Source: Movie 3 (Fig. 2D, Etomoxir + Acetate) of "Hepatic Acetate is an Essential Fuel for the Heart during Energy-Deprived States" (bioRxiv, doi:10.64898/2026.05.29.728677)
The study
The authors ask which circulating metabolites the heart can use when nutrients are scarce, using fasted mice, isolated perfused hearts and cultured primary mouse cardiomyocytes.

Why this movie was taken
It is one condition in a set of recordings of spontaneous beating. Cardiomyocytes were isolated from neonatal mice (postnatal day 1-3), with fibroblasts reduced by pre-plating, and no gene knockdown is indicated. The label reads "Etomoxir + Acetate": according to the figure legend, cells were kept for 6 h in glucose-free medium with 40 µM etomoxir, used to limit fatty acid use, with acetate added (concentration not given). Single panel, transmitted light on an inverted microscope; no fluorescent marker, so colours carry no reporter signal. The printed clock runs from 00:00:00 to 00:00:18, apparently hours:minutes:seconds, so about 18 s over 151 frames. Scale bar 40 µm according to the legend. Individual cells are not labelled by type.

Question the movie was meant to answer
Do the cells in this field beat spontaneously in this condition, and if so where, how often and how regularly?

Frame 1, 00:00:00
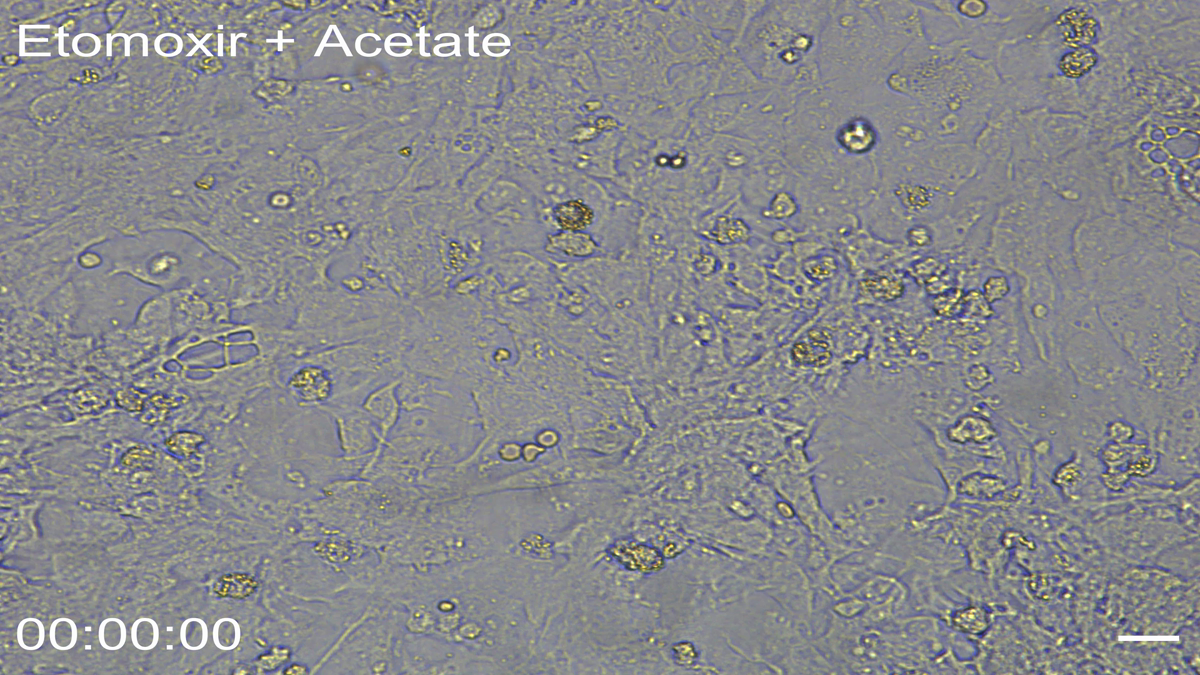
These are neonatal mouse heart cells, mostly cardiomyocytes with probably some remaining fibroblasts, spread on the dish and joined into a patchy sheet. Neonatal cardiomyocytes can fire without a nerve or pacemaker: the membrane drifts to threshold, calcium enters and triggers more release from the sarcoplasmic reticulum, and myosin pulls on actin until calcium is pumped away. Gap junctions can pass the excitation on, so touching cells often beat together. Myosin, the calcium pumps and the sodium pump all need ATP.

The experiment limits the fuels for that ATP. Glucose is absent, and etomoxir blocks CPT1, the step that lets long-chain fatty acids into mitochondria. Acetate bypasses CPT1: it can be activated to acetyl-CoA and feed the TCA cycle. Amino acids or stored glycogen might also contribute, so beating here alone would not prove acetate is the fuel.

After 6 h, much of the sheet is still attached, with flattened, granular cells in broad contact around smooth areas that are bare or very thinly covered. Rounded, coarsely granular cells sit among them, probably stressed, dying or poorly attached, though prior isolation damage could explain them equally well. Transmitted light cannot separate myocytes from fibroblasts by shape alone, and one still frame cannot show whether anything contracts.

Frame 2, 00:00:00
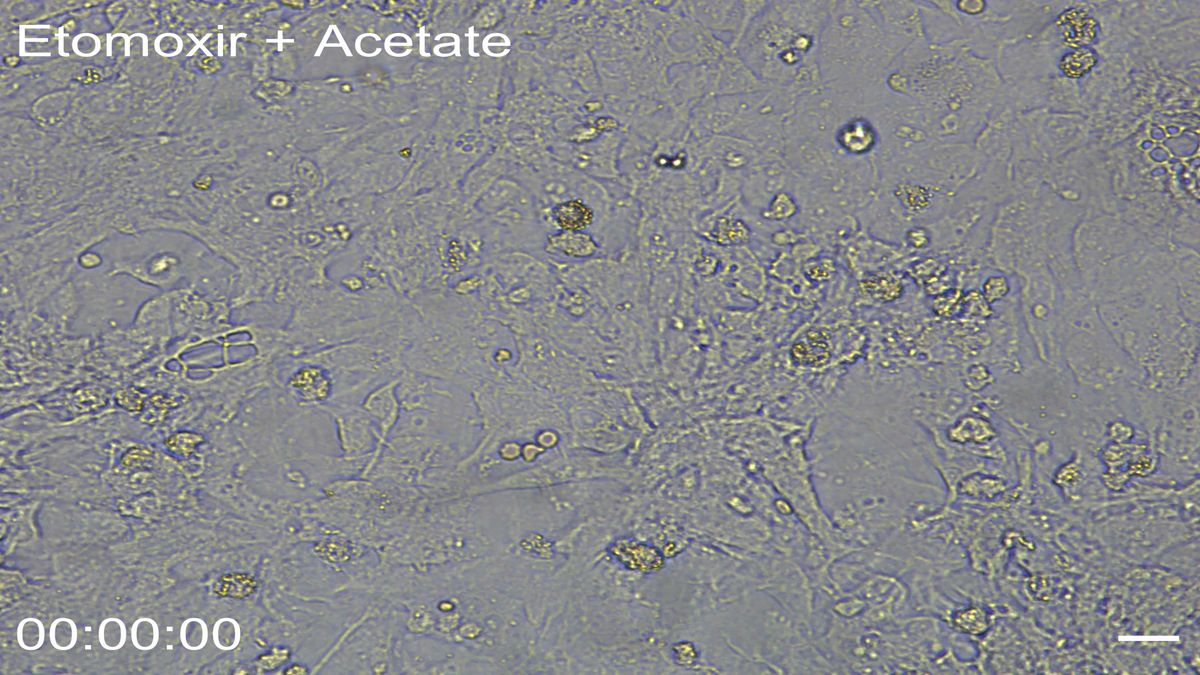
The sheet is probably contracting as a whole: within about an eighth of a second, cells in several places draw together at once. The pull is strongest in the central field, where small landmarks above the middle shift 2-3 µm toward it and cells below, beside the smooth area, shift about 2 µm toward it from the opposite side. The left and upper-left parts of the sheet and the patch at the lower right move 1-2 µm in the same step. The large granular cell near the centre and other rounded cells move less than 1 µm, and the directions differ from place to place, so stage drift or refocusing does not explain this, and fibroblast crawling is far too slow.

Calcium released inside the myocytes is probably engaging myosin, and their adhesions carry the pull into neighbouring cells. Separate patches that shorten together suggest shared excitation through gap junctions, though some moving cells may be passive and one step proves no coupling. If this is a beat, these cells still have enough ATP to drive crossbridges after 6 h. Only relaxation and repetition will show whether it is a rhythm.

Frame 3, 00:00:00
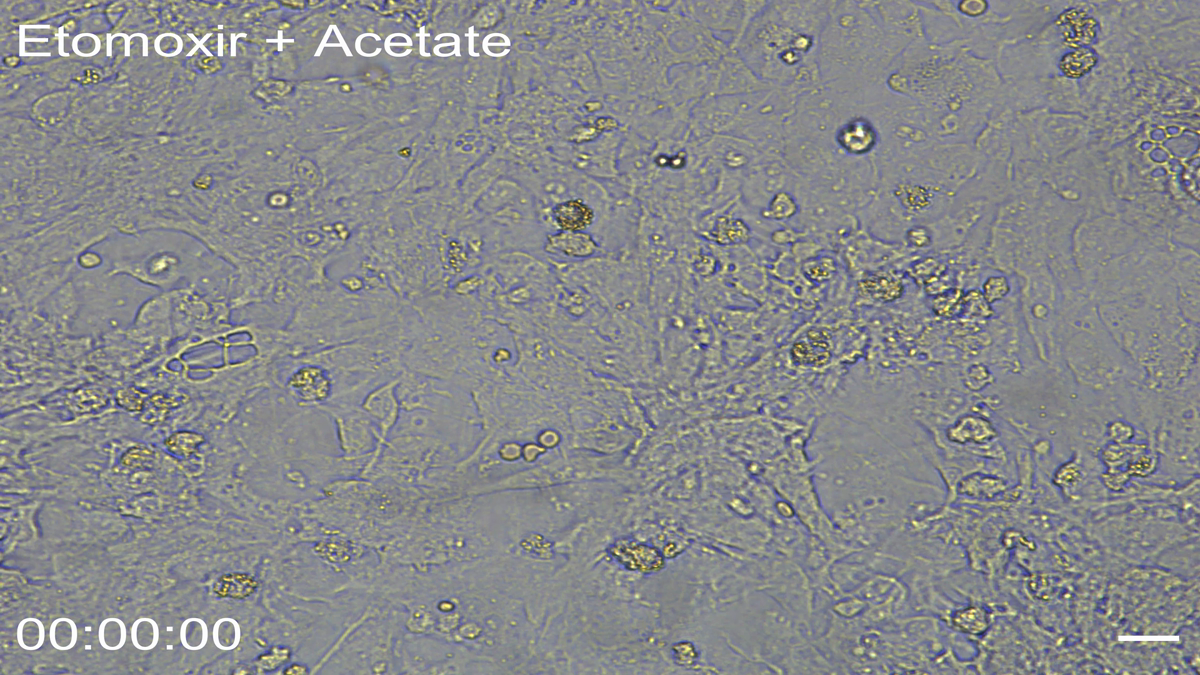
The beat is probably relaxing, but not everywhere at once. Cells in the lower part of the central patch, beside the smooth area, spring back outward by about 2 µm to near their starting places, and the lower-right patch also lets go. Cells above the middle have given back only about half a micrometre of their shift, while the vacuolated compartments in the left part shorten a little further. The large granular cell and the three small round cells on the flank hardly move, so the return is not a shift of the dish. A slow crawl or a one-way retraction would not reverse this fast.

In cardiomyocytes, relaxation follows when SERCA returns calcium to the sarcoplasmic reticulum and the sodium-calcium exchanger expels the rest. Myosin heads then let go of actin, which itself needs ATP, and stretched titin and neighbouring attachments probably recoil. Severe ATP shortage would instead favour sustained contracture, so these cells probably still have usable ATP, though its source remains unproven. The staggered release could mean later excitation or slower calcium removal in the upper and left parts.

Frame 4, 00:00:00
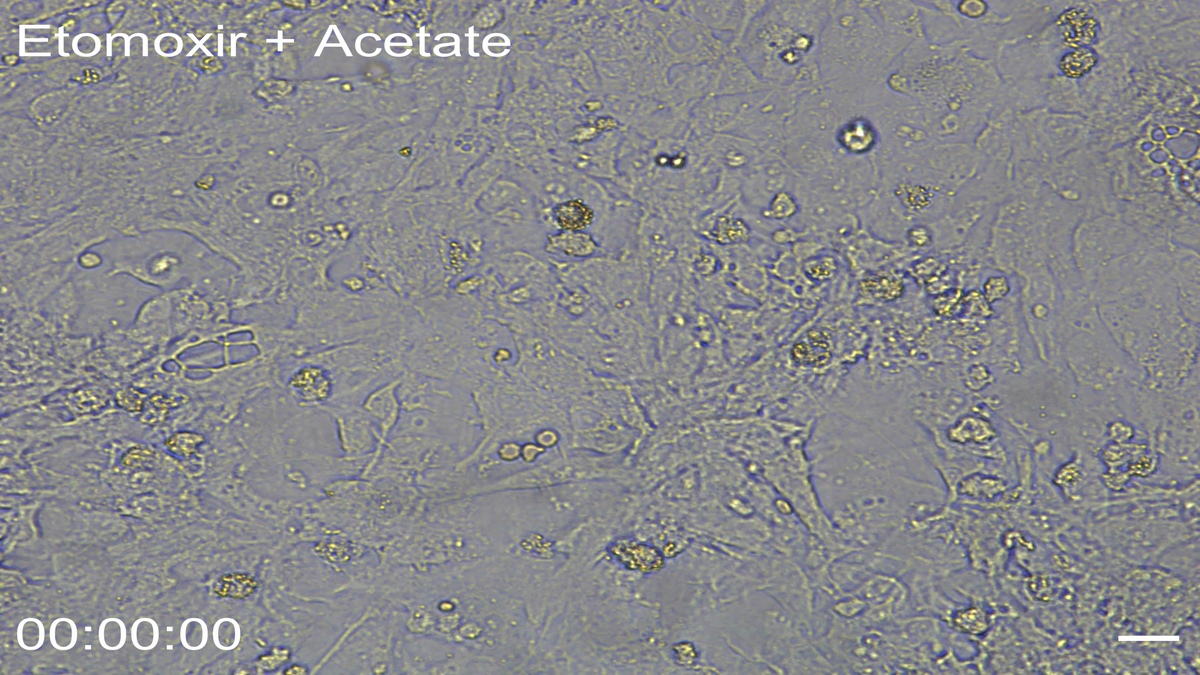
The left part of the sheet now relaxes while the lower centre already begins to shorten again. A group of clear compartments, probably a vacuolated cell or a few adjoining ones, lengthens by about 4 µm along its long axis as its ends move apart. Its ends had drawn together in the two preceding images, so this is a return toward resting length. The upper-left cells and those above the central patch ease back as well. In the same image, cells beside the smooth area move about 2 µm back into the central patch, and the lower-right patch shortens too. A large granular cell beside the compartments and a small round one nearby hold still, so the strain is local.

Beating therefore is not confined to one patch, and the left part probably runs roughly a tenth of a second behind the lower centre. The compartments may belong to a contracting myocyte, or be a passive structure squeezed and released by neighbours. Whether the lag is slow conduction, slower contraction or an independent pacemaker needs more cycles.

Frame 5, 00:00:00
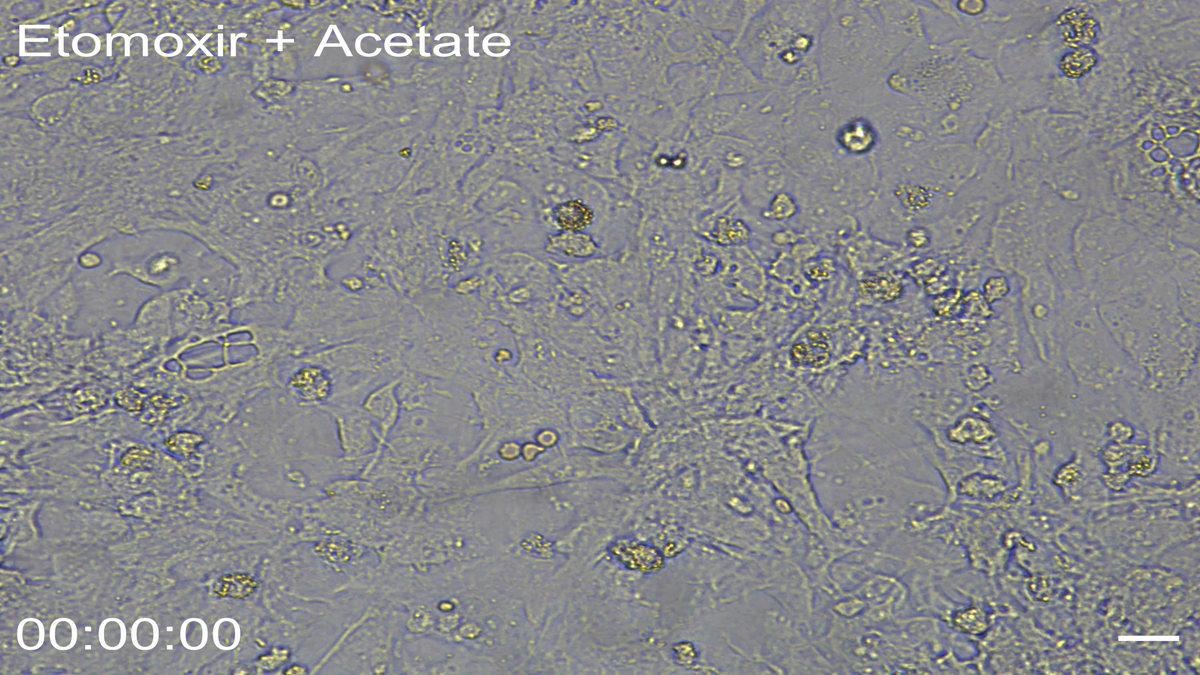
The second beat now spreads across the sheet. The lower central cells, which had begun to shorten one image earlier, pull in by nearly another micrometre. Cells above the middle of the patch shift about 2 µm toward it, and those at the left edge and upper left shorten again too. The vacuolated compartments have drawn in about 2 µm, roughly half of their full excursion. The large granular cell next to the patch moves less than 1 µm.

A renewed pull suggests that the membrane recovered excitability and the sarcoplasmic reticulum held enough calcium for another release. The two beats peak roughly 0.3-0.4 s apart, a short interval. The order, with the lower centre and lower right first, then the upper centre and left, matches the order in which the first beat relaxed. That fits excitation starting on the lower side and reaching the left later, though mechanical pull alone could delay movement in passive cells. One interval says nothing about regularity.

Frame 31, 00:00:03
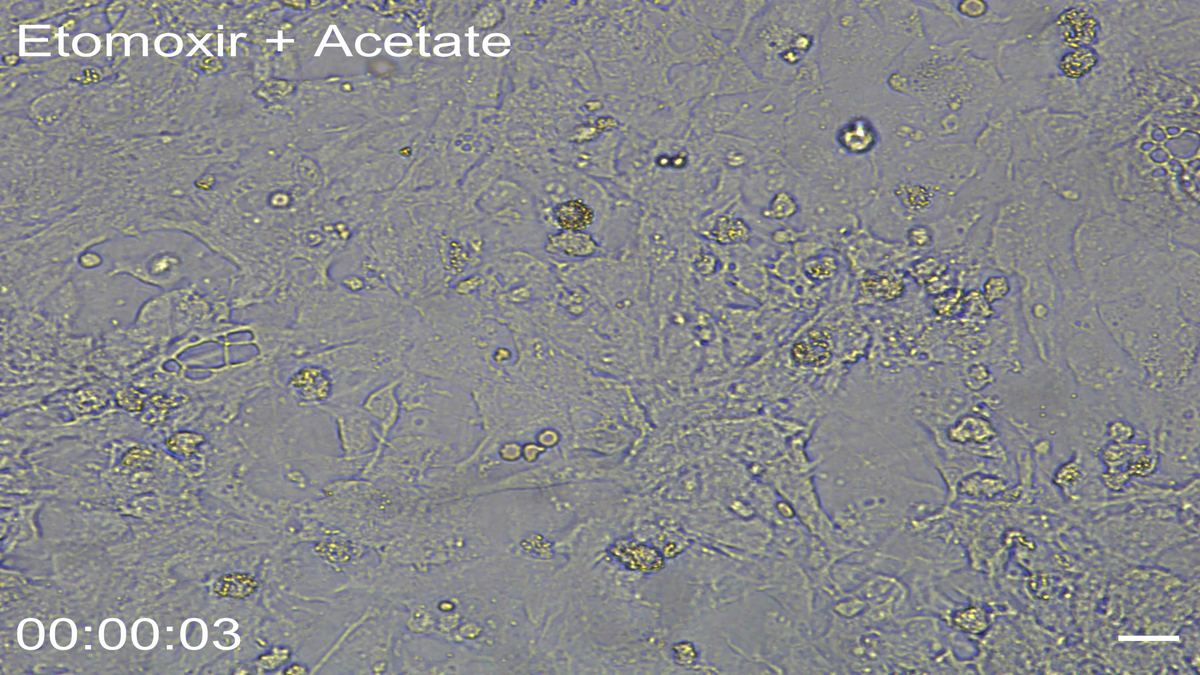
The sheet keeps cycling, with no sign of failing: about eight beats have passed in the first three seconds, one every 0.46 s or so, about 130 per minute. The left and upper-left parts have followed every one of these beats, with the upper-left cells and the vacuolated compartments peaking roughly a tenth of a second after the lower centre. That constant one-to-one order fits a shared trigger better than separate pacemakers. In cultured neonatal rat monolayers the impulse travels at about 17 cm/s (PMC9713696), which would cross this distance in a few milliseconds, so the lag probably reflects slower shortening, weak coupling or a slow detour.

Between beats the cells are not ratcheting shorter. In this relaxed image the patch's border with the smooth area, the large granular cell and the compartments sit at nearly their starting places. Cells losing ATP or overloading with calcium would tend to shorten progressively, round up or tear from neighbours. Myocytes here probably still clear calcium between beats, while adhesions withstand the repeated pull. A few seconds cannot rule out slow energy decline or identify acetate as the fuel.

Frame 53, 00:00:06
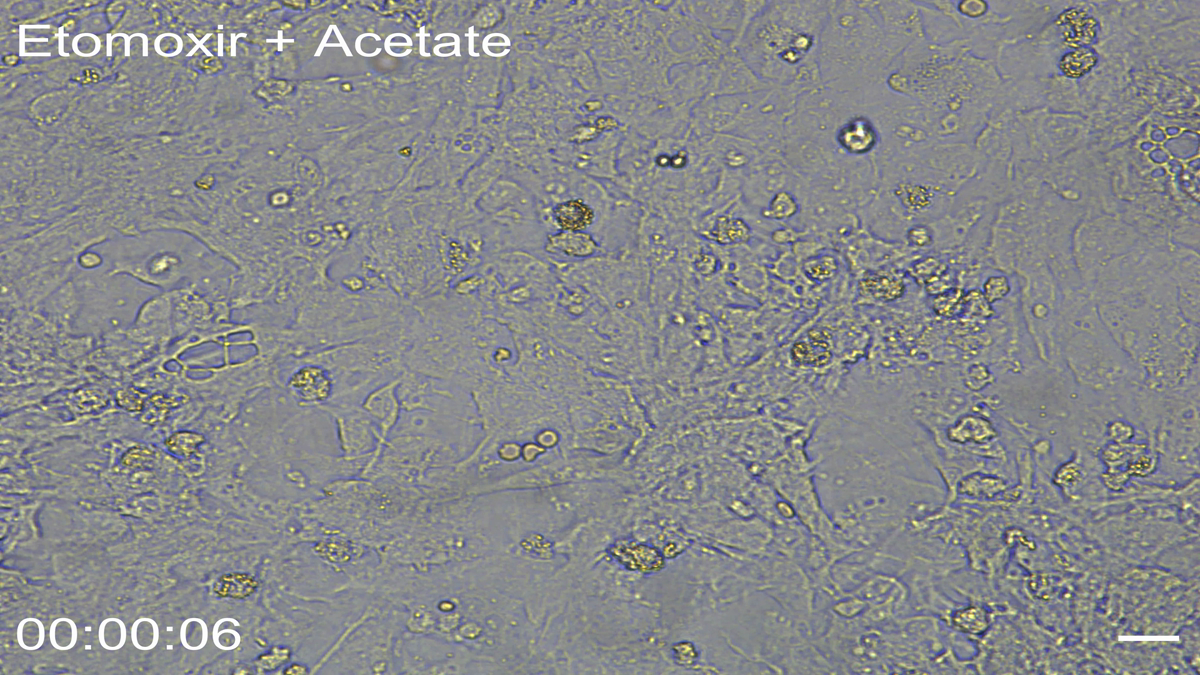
The left and upper parts of the sheet have just missed a beat that the centre made. A little after 4 s, cells in the lower central patch and the lower-right patch shorten by roughly 60-100% of their usual amount, while most cells in the upper field and left part show only about 10-40% of theirs. The vacuolated compartments draw in about 1.5 µm instead of 4. Those parts therefore pause for about 1 s, twice their usual interval, then rejoin on the next beat. Excitation probably started on the lower side and failed to spread upward and left, because the coupling is weak or those cells were still refractory. A failed calcium release is possible too. The small leftover movement is probably passive pull.

Central contraction continues: in the latest cycle, cells behind the smooth area's edge shift about 2.5 µm into the patch, the edge itself about 1.3 µm, and most of this reverses about an eighth of a second later. Resting places are unchanged, so shortening is not building up as in contracture. A single missed response points to conduction or recovery, not to a general lack of ATP.

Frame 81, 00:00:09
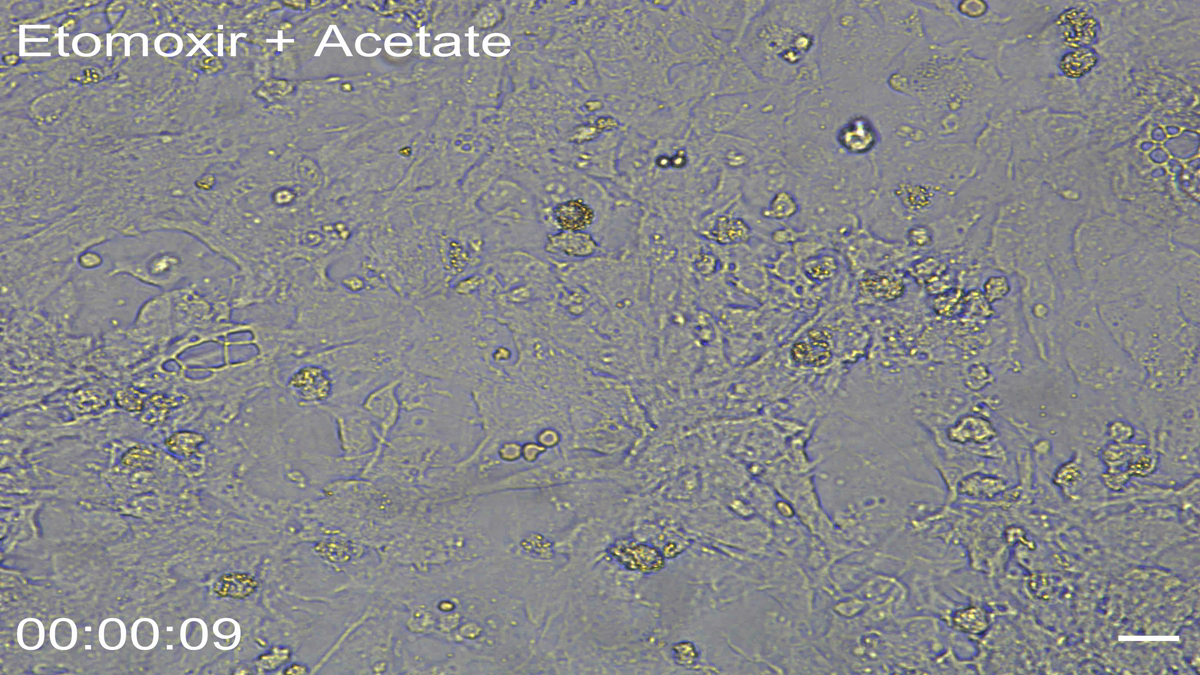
The central myocytes are still twitching from the same resting length after about twenty-one beats. In the latest cycle, a small oval cell and a bright granule behind the smooth area's edge jump nearly 3 µm into the patch, then return within about an eighth of a second and stay put for the rest of the cycle, while the large granular cell above barely moves. The left part has resumed following every beat since its missed one, again about a tenth of a second later, so the failure did not persist.

The patch spends most of each cycle relaxed. In cardiomyocytes this is when SERCA refills the sarcoplasmic reticulum, calcium channels recover and the membrane drifts back toward threshold. A return to the same rest position argues against calcium building up between beats.

The sheet's attachments and the vacuolated cells look unchanged at rest. One small rounded cell to the upper left has shifted about 2-3 µm, mostly in the last few seconds, probably because it is loosely attached. The fuel source remains unresolved.

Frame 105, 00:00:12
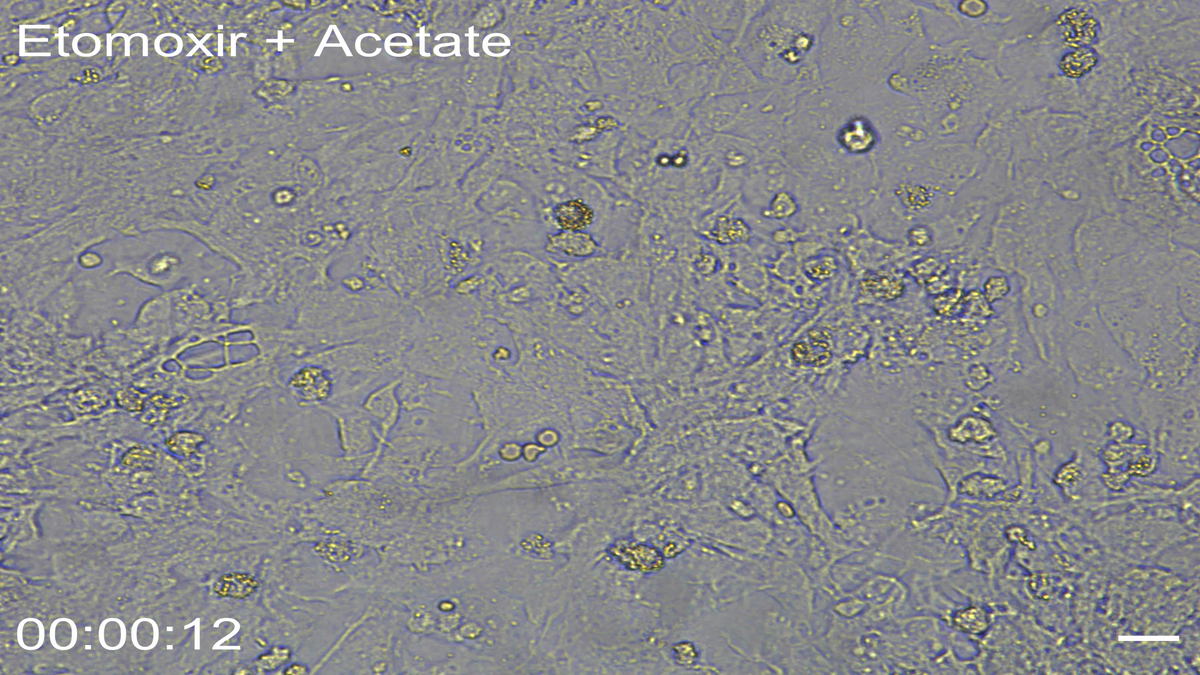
The sheet still contracts briefly and recovers, with no run-down by 12 s, about twenty-eight beats in. In the latest cycle, landmarks beside the smooth area shift only about 1-2 µm into the patch and return by the next image, but cells above the patch and in the upper-left part shorten by close to their usual amount on the same beat. The smaller shift is therefore probably a peak missed between images, not weakening. The left part has continued to follow every central beat.

The patch, its attachments and the vacuolated cells keep the same resting arrangement as three seconds earlier, with no sign of contracture or detachment. In working hearts, ATP stores last only seconds to minutes without resynthesis. Cells twitching after 6 h in this medium are therefore probably still making ATP, but attributing it to acetate would need an etomoxir-only comparison and tracing of labelled acetate.

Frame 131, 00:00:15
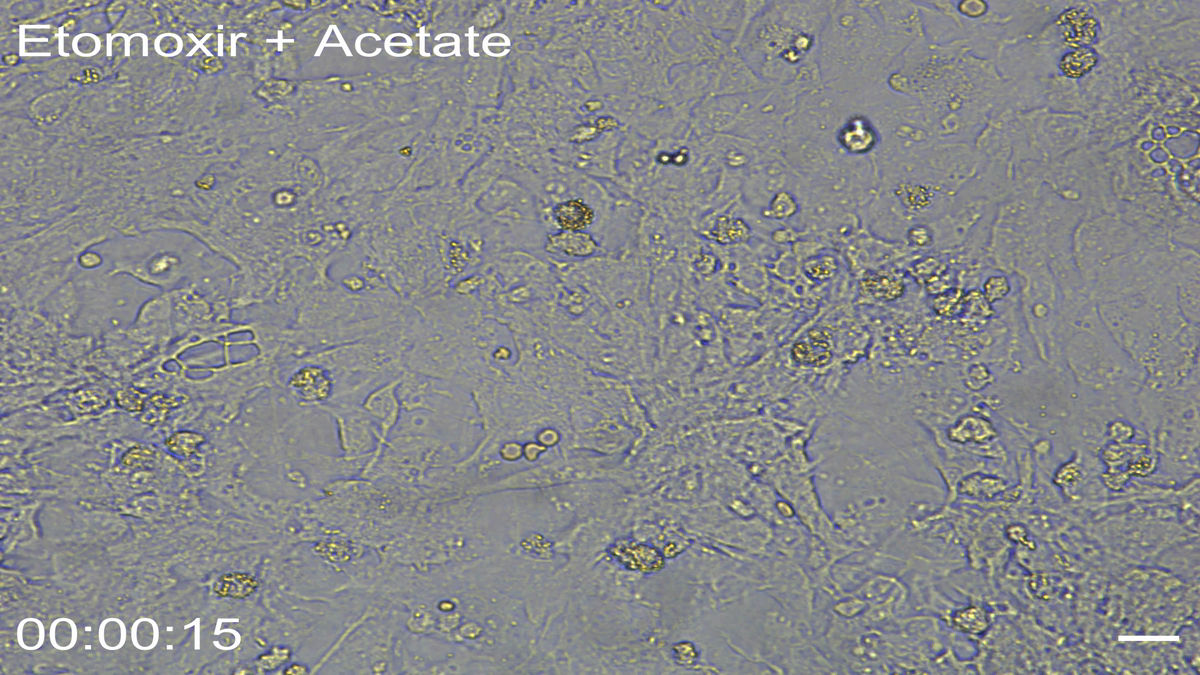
The sheet is still beating at about the same strength at 15 s, about thirty-four beats in. In the latest cycle, the small oval cell behind the smooth area's edge jumps about 3 µm into the patch, returns by the next image and then stays put, while the large granular cell above holds nearly still. The rhythm is not strictly even: a little after 14 s, centre and left alike pause for about 0.6 s before the next beat, against the usual 0.46 s. Since all regions wait together, the trigger itself probably came late, as opposed to spread failing.

Rounded cells directly across the smooth area move less than about half a micrometre, but the patch beyond them at the lower right contracts on the same beats as the centre, at the same moment or slightly earlier. The gap, bare or thinly covered, may interrupt the adhesions that carry pull, while excitation probably travels around it through connected cells.

Resting positions are unchanged, giving no sign of contracture. Energy supply probably still meets demand, but its source remains unresolved.

